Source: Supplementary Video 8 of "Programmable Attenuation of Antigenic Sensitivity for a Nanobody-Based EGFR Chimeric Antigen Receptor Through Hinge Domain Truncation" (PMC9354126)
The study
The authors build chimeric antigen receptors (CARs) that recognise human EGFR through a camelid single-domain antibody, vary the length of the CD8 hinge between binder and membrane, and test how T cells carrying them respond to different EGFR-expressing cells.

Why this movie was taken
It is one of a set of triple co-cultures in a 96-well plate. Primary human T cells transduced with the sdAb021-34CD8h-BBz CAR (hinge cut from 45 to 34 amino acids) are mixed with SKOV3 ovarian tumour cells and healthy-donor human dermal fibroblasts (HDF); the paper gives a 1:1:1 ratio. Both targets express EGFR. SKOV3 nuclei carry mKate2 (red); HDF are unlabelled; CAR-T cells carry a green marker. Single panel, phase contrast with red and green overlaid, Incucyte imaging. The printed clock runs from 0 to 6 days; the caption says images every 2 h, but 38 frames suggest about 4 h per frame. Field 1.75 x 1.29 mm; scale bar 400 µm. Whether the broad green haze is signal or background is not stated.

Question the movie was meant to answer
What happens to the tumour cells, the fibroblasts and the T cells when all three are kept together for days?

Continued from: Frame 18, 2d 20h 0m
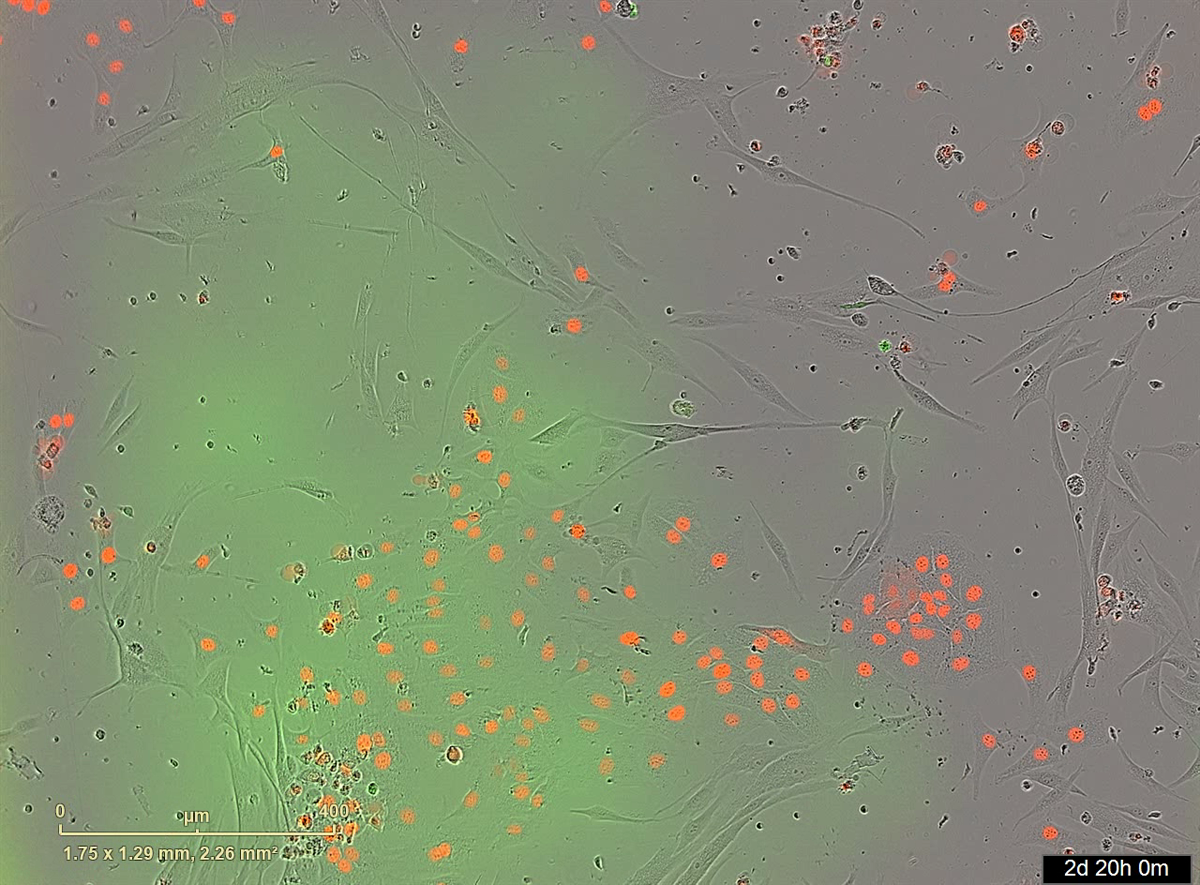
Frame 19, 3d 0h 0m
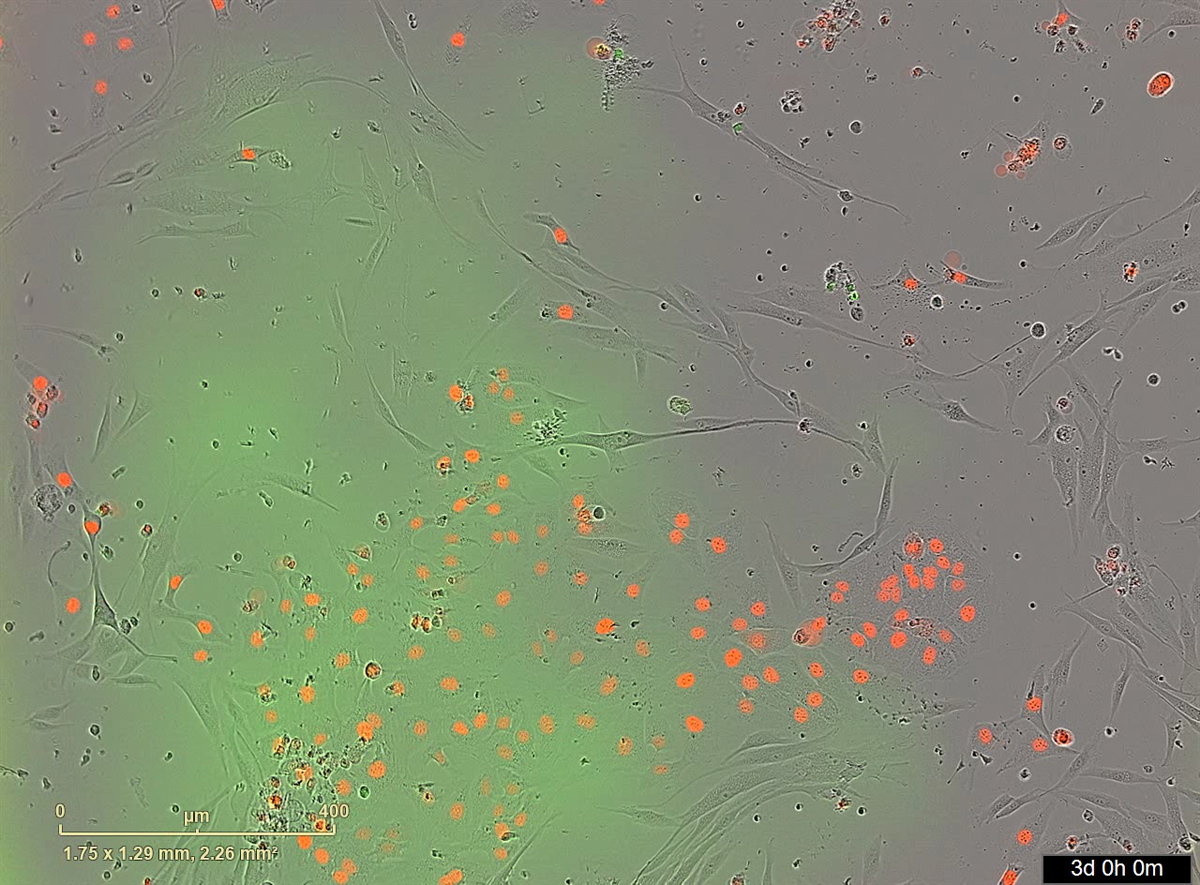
SKOV3 death has now reached inside the smaller island, while surviving tumour cells keep renewing nearby. A granular remnant with only faint mKate2 lies among that island's intact nuclei, and a cell at its upper border has rounded with patchy mKate2, mitosis or early death. The flat, diffusely filled cell is gone and compact nuclei occupy that area, so its mKate2 was probably re-imported after division rather than leaking. The narrow cell beside the large island has retracted, with a dark rounded body against its diffuse mKate2, probably dying.

In the upper-right region, the rounded clump has broken into blebs, but I wrote off the neighbouring group too early: at least two of its cells are spread and separate again. A large oval cell filled with mKate2 near the right edge may be in mitosis.

Marker-positive spots now sit within two clusters of small bodies. In other CAR-T systems activated T cells cluster like this, but debris could too. Small unlabelled bodies lying clear of tumour debris now number about 65, against about 40 at 2d 16h, a first hint that T cells are accumulating. Most fibroblasts remain elongated and motile.

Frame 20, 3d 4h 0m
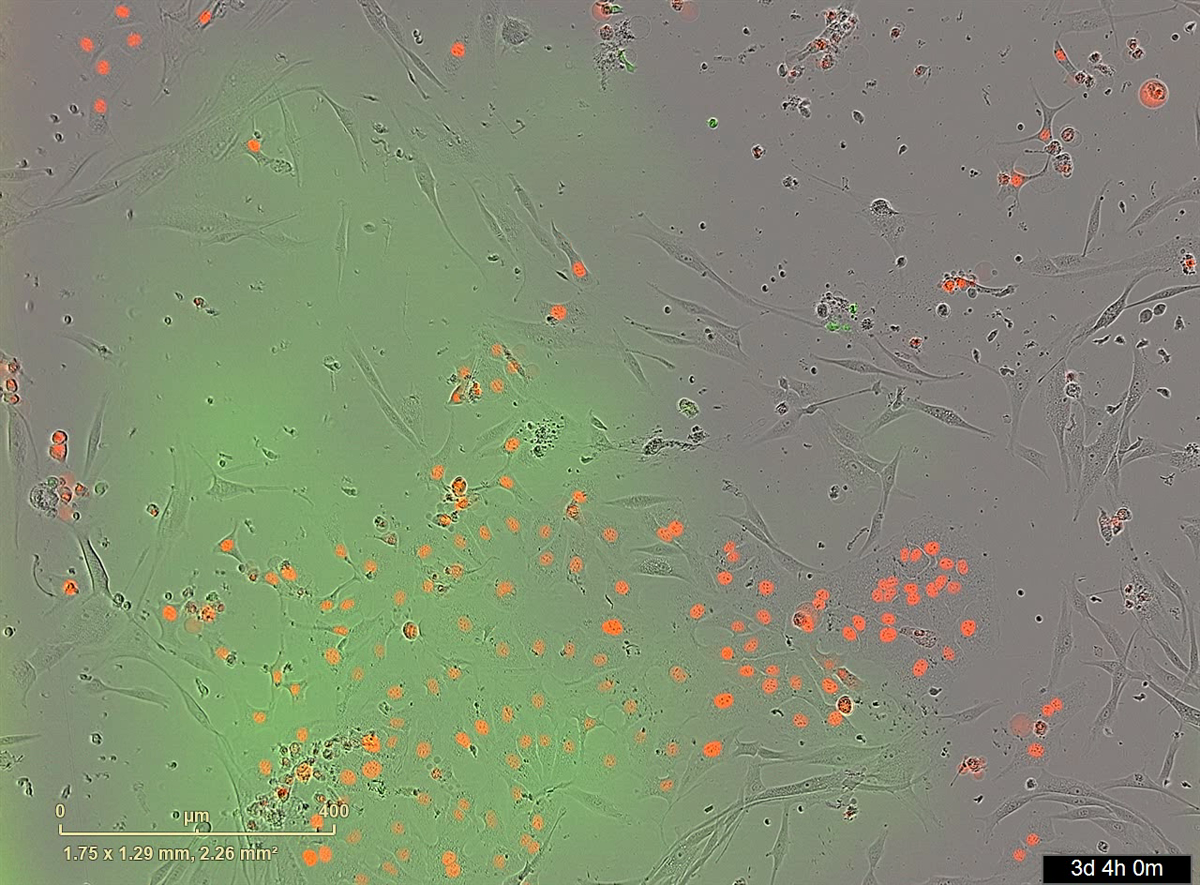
SKOV3 renewal and loss are still running side by side. The rounded cell at the smaller island's upper border has been replaced by two neighbouring nuclei, so it was probably in mitosis, and that island stays largely intact around its old remnant. The oval cell near the right edge has instead become a sphere of paler mKate2 with a brighter core, so my mitosis suggestion now looks less likely than swelling during death.

Sparse SKOV3 fare worse. The upper-right pair I had called surviving has given way to a compact, blebbed mass, and a small group beside the smaller island now includes a blebbed clump and a leaking bubble. More compact dark bodies mark the large island's upper tip and left flank.

A marker-positive body is round and free where a fibroblast process lay, so it no longer depends on that cell for position, but its identity remains open. One long fibroblast in mid-field has been replaced by dark, beaded material, probably collapse. Most others remain elongated, so sparing looks relative, not complete.

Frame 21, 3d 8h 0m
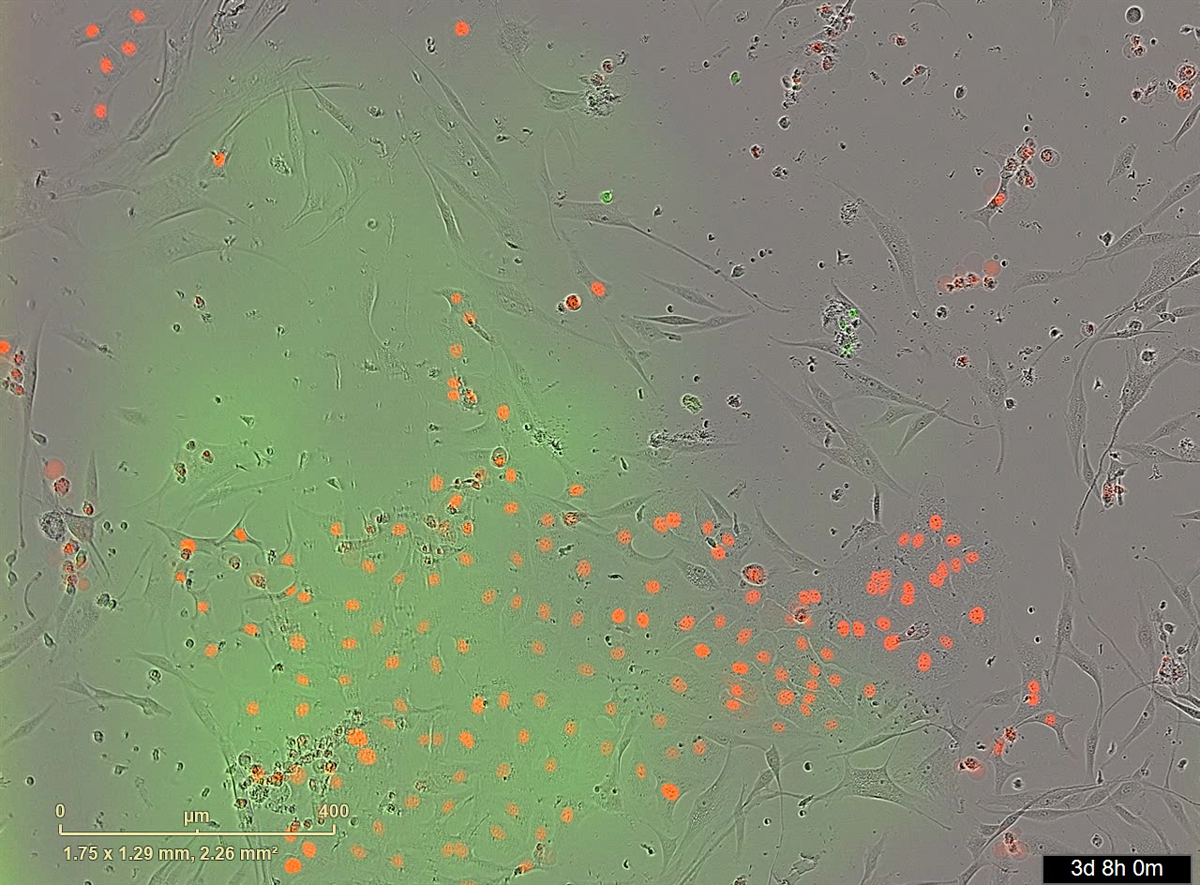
SKOV3 are still being lost mainly where they stand alone or in small groups, while the packed islands hold. In the upper-right region, spread cells have been reduced to one angular survivor beside a chain of rounded, mKate2-bearing bodies. The pale sphere near the right edge is gone, leaving small textured bodies nearby, which supports swelling and rupture over mitosis. A rounded pair at the left edge has become a leaking bubble.

Within the smaller island, a leaking cell has collapsed to a compact remnant among intact nuclei. A dark, rounded neighbour has disappeared without an obvious remnant, so it may have divided. Another cell has now rounded with textured mKate2, its fate open. Contained loss here suggests limited T-cell access, though replacement by division probably contributes.

The marker-positive body beside the upper debris is gone, and a round one now touches a fibroblast process about 200 µm away. If they are the same body, a motile T cell or loose drift would fit. Most fibroblasts remain elongated and keep repositioning.

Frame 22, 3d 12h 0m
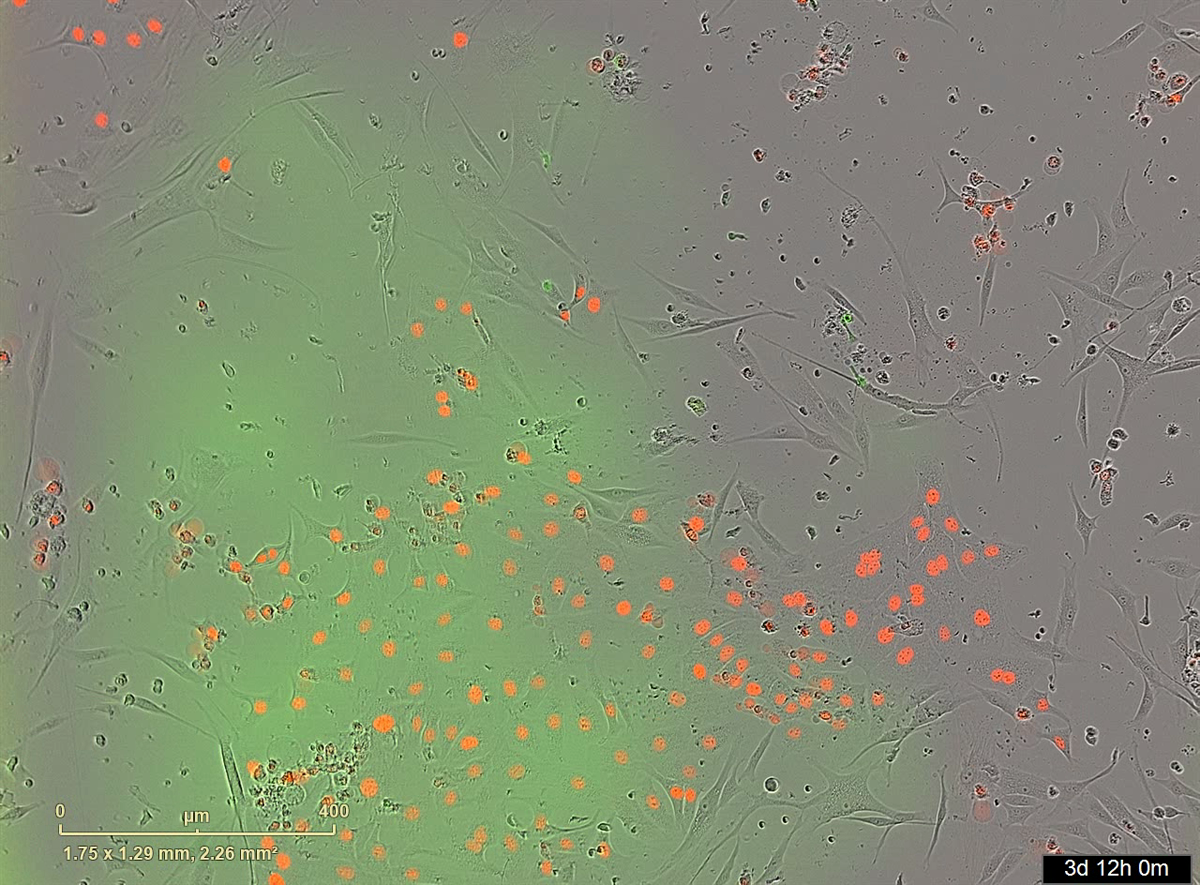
SKOV3 death has now broken into the packed islands, so close packing no longer protects them and my suggestion of limited T-cell access fits this stage less well. Within 4 h, many dark, rounded bodies appear among the smaller island's tightly spaced nuclei. Several carry condensed mKate2, and pale mKate2 haloes nearby suggest leaking membranes. Such near-synchronous loss fits CAR-T cells entering and killing serially, but bystander cytokines or stress from dying neighbours remain possible. Bodies without obvious mKate2 could be T cells or fragments.

The attack is uneven: broad SKOV3 on the far side of that island stay spread. The textured, rounded cell has given way to a nucleus beside diffuse mKate2, favouring death. The large island's left flank also breaks into clumps and bubbles. Renewal persists above it, where a rounded cell and its neighbour have become three nuclei, probably by division, with a marker-positive body now alongside.

Fibroblasts bordering the damaged island remain mostly elongated, strengthening relative sparing.

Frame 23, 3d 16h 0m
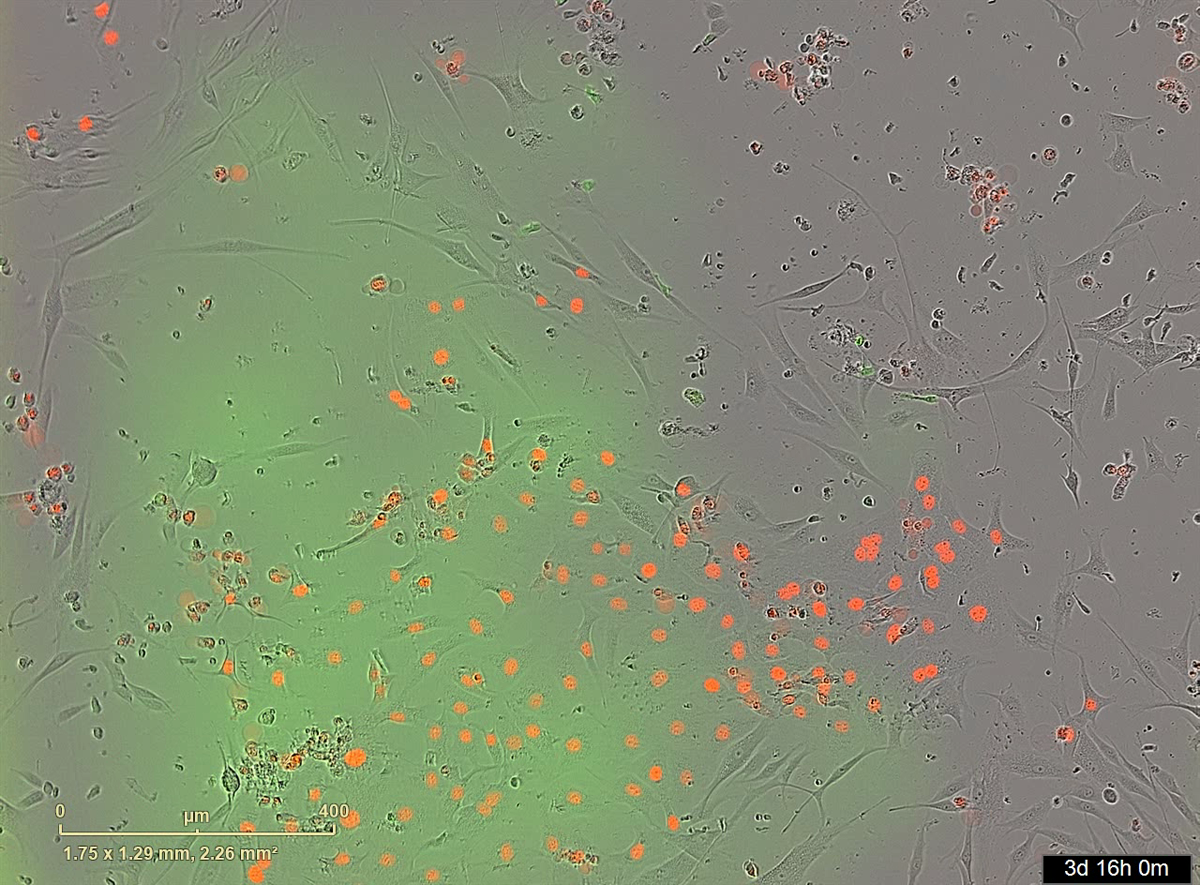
SKOV3 death is now spreading through both islands and outpacing any division I can identify. Among the broad cells on the smaller island's far side, which had seemed spared, two condensed bodies with pale mKate2 haloes replace part of a nuclear group. In its packed core intact nuclei are sparser, and a condensed remnant near its border with the large island now has a pale mKate2 bubble, so membrane failure probably follows nuclear collapse. The large island's upper and left flanks gain more condensed bodies.

Isolated SKOV3 fare no better: the angular upper-right survivor has collapsed into the debris clump, and at least one cell near the top leaks mKate2. Scattered foci rather than a single advancing front fit T cells killing at many sites, though shared cytokines could contribute.

Fibroblasts bordering the dying cells stay elongated, so loss remains selective. Marker-positive bodies are still few, one now stretched along a fibroblast process. Small unlabelled bodies clear of the debris, however, have reached about 95, roughly double their number a day earlier, so T cells are probably accumulating even though most show no resolvable marker.

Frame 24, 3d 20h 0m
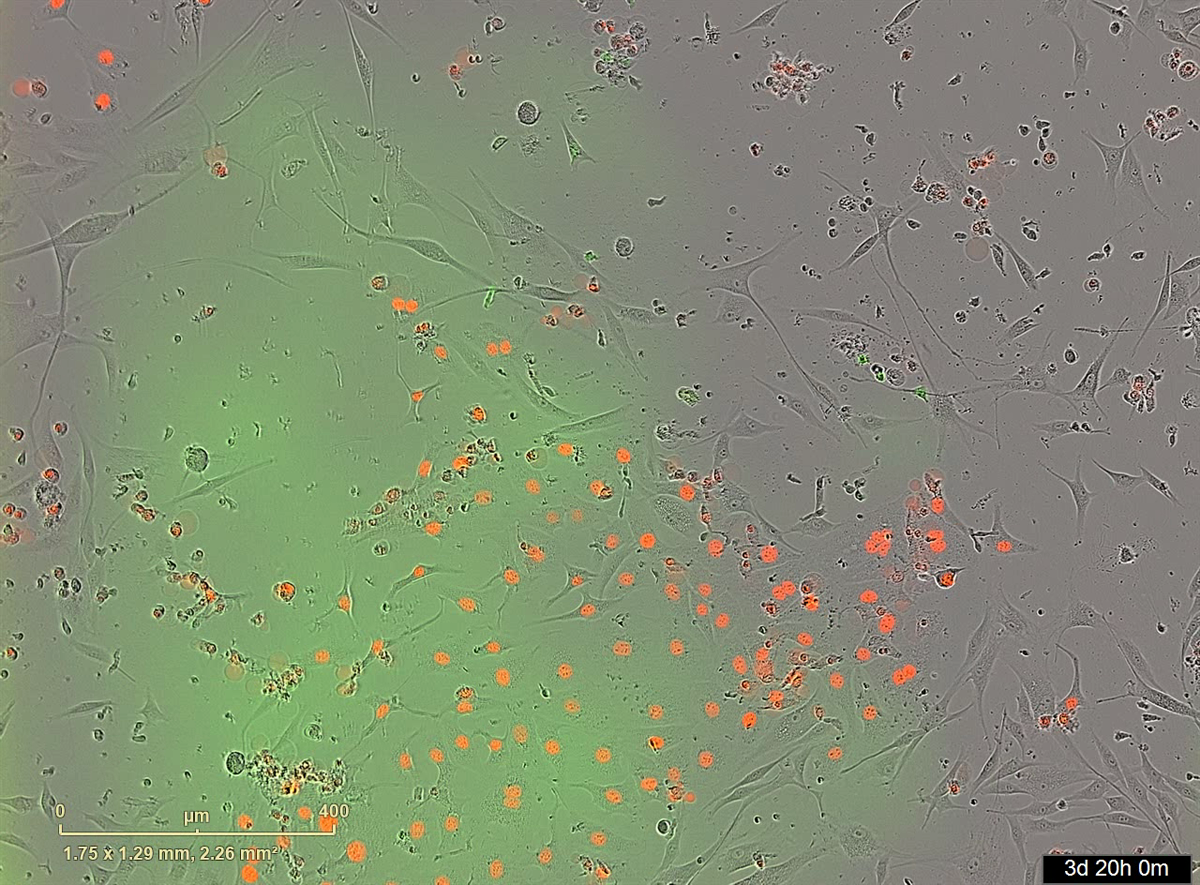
SKOV3 death now reaches deeper into the smaller island's far side, where dying cells line up in a chain of condensed, leaking bodies between broad survivors. Several bright nuclei have gone from that side, and one cell at its edge is newly rounded and dark. A tight group of nuclei persists, perhaps one multinucleate cell. The scattered SKOV3 above fare unevenly: three intact nuclei near fibroblast processes have become condensed bodies or pale mKate2 haloes, while two close nuclear pairs nearby suggest division, though I cannot track their parents securely. The large island's left flank keeps thinning into debris.

Many small, elongated bodies without resolvable marker lie among the dying cells and on open surface. Those clear of debris number about 125, about three times the day-2 level, and they change place between frames, so motile, expanding T cells are now the likeliest reading.

Most fibroblasts stay elongated. A few unlabelled granular spheres, two newly evident in open areas, could be mitotic or dying fibroblasts. One marker-positive body is now broad and triangular, so marker signal alone looks less reliable for identifying T cells.

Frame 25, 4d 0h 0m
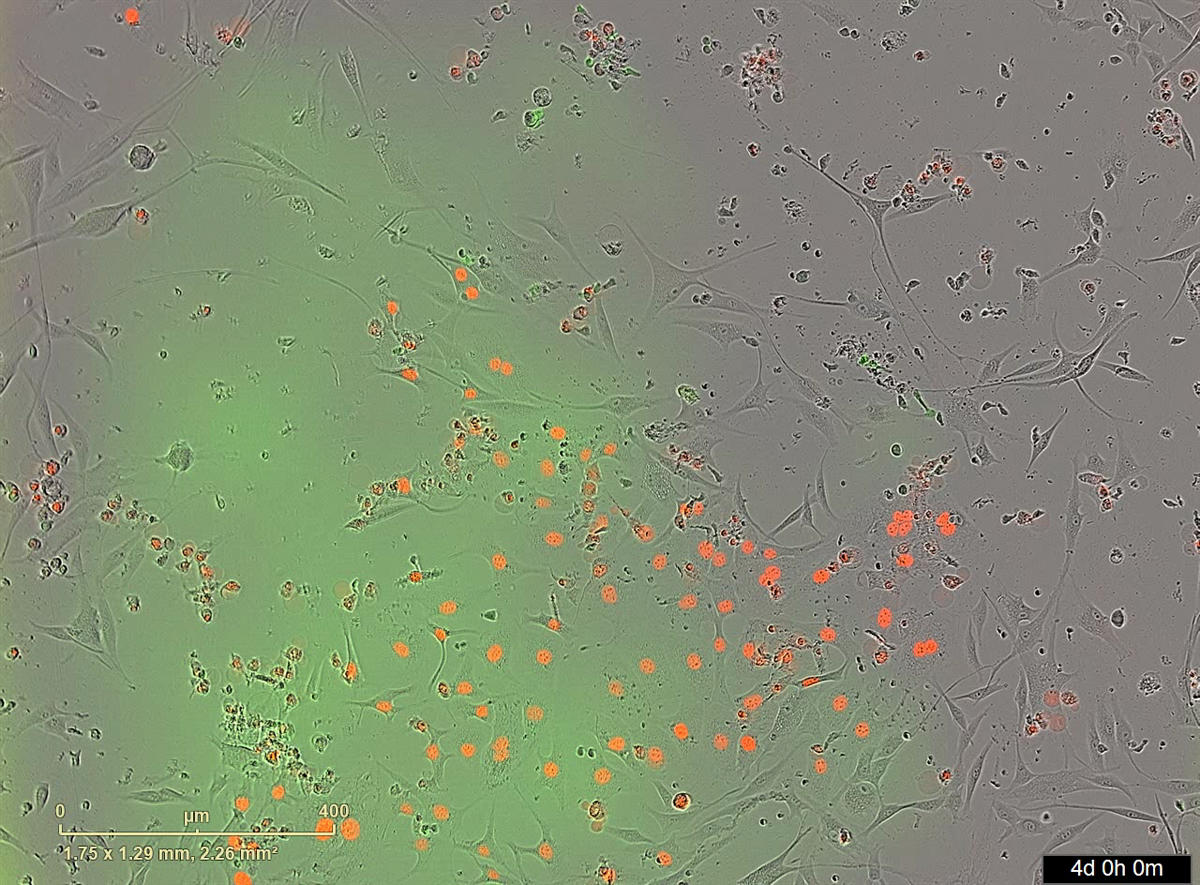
SKOV3 loss continues in both islands, but the decline is gradual and many spread tumour cells still have intact nuclei. A new column of condensed, mKate2-bearing bodies runs through the area between the islands, and the large island's left flank loses more cells to debris. The rounded, dark cell at the smaller island's edge has become a condensed body beside a pale mKate2 halo, so it was dying rather than dividing. At the lower right, a narrow SKOV3 among fibroblasts leaks mKate2 while its neighbours remain elongated, again favouring selective killing.

The tight nuclear group shifts as a unit without separating, strengthening the multinucleate reading, perhaps from failed cytokinesis.

Most fibroblasts stay spread. One granular sphere has collapsed beside a bubble, suggesting death, while another stays rounded with fine processes, its fate unclear. The triangular marker-positive body is gone and a round one lies nearby. The small, probably T-cell bodies hold their gain at about 130 clear of debris, with little change in this interval.

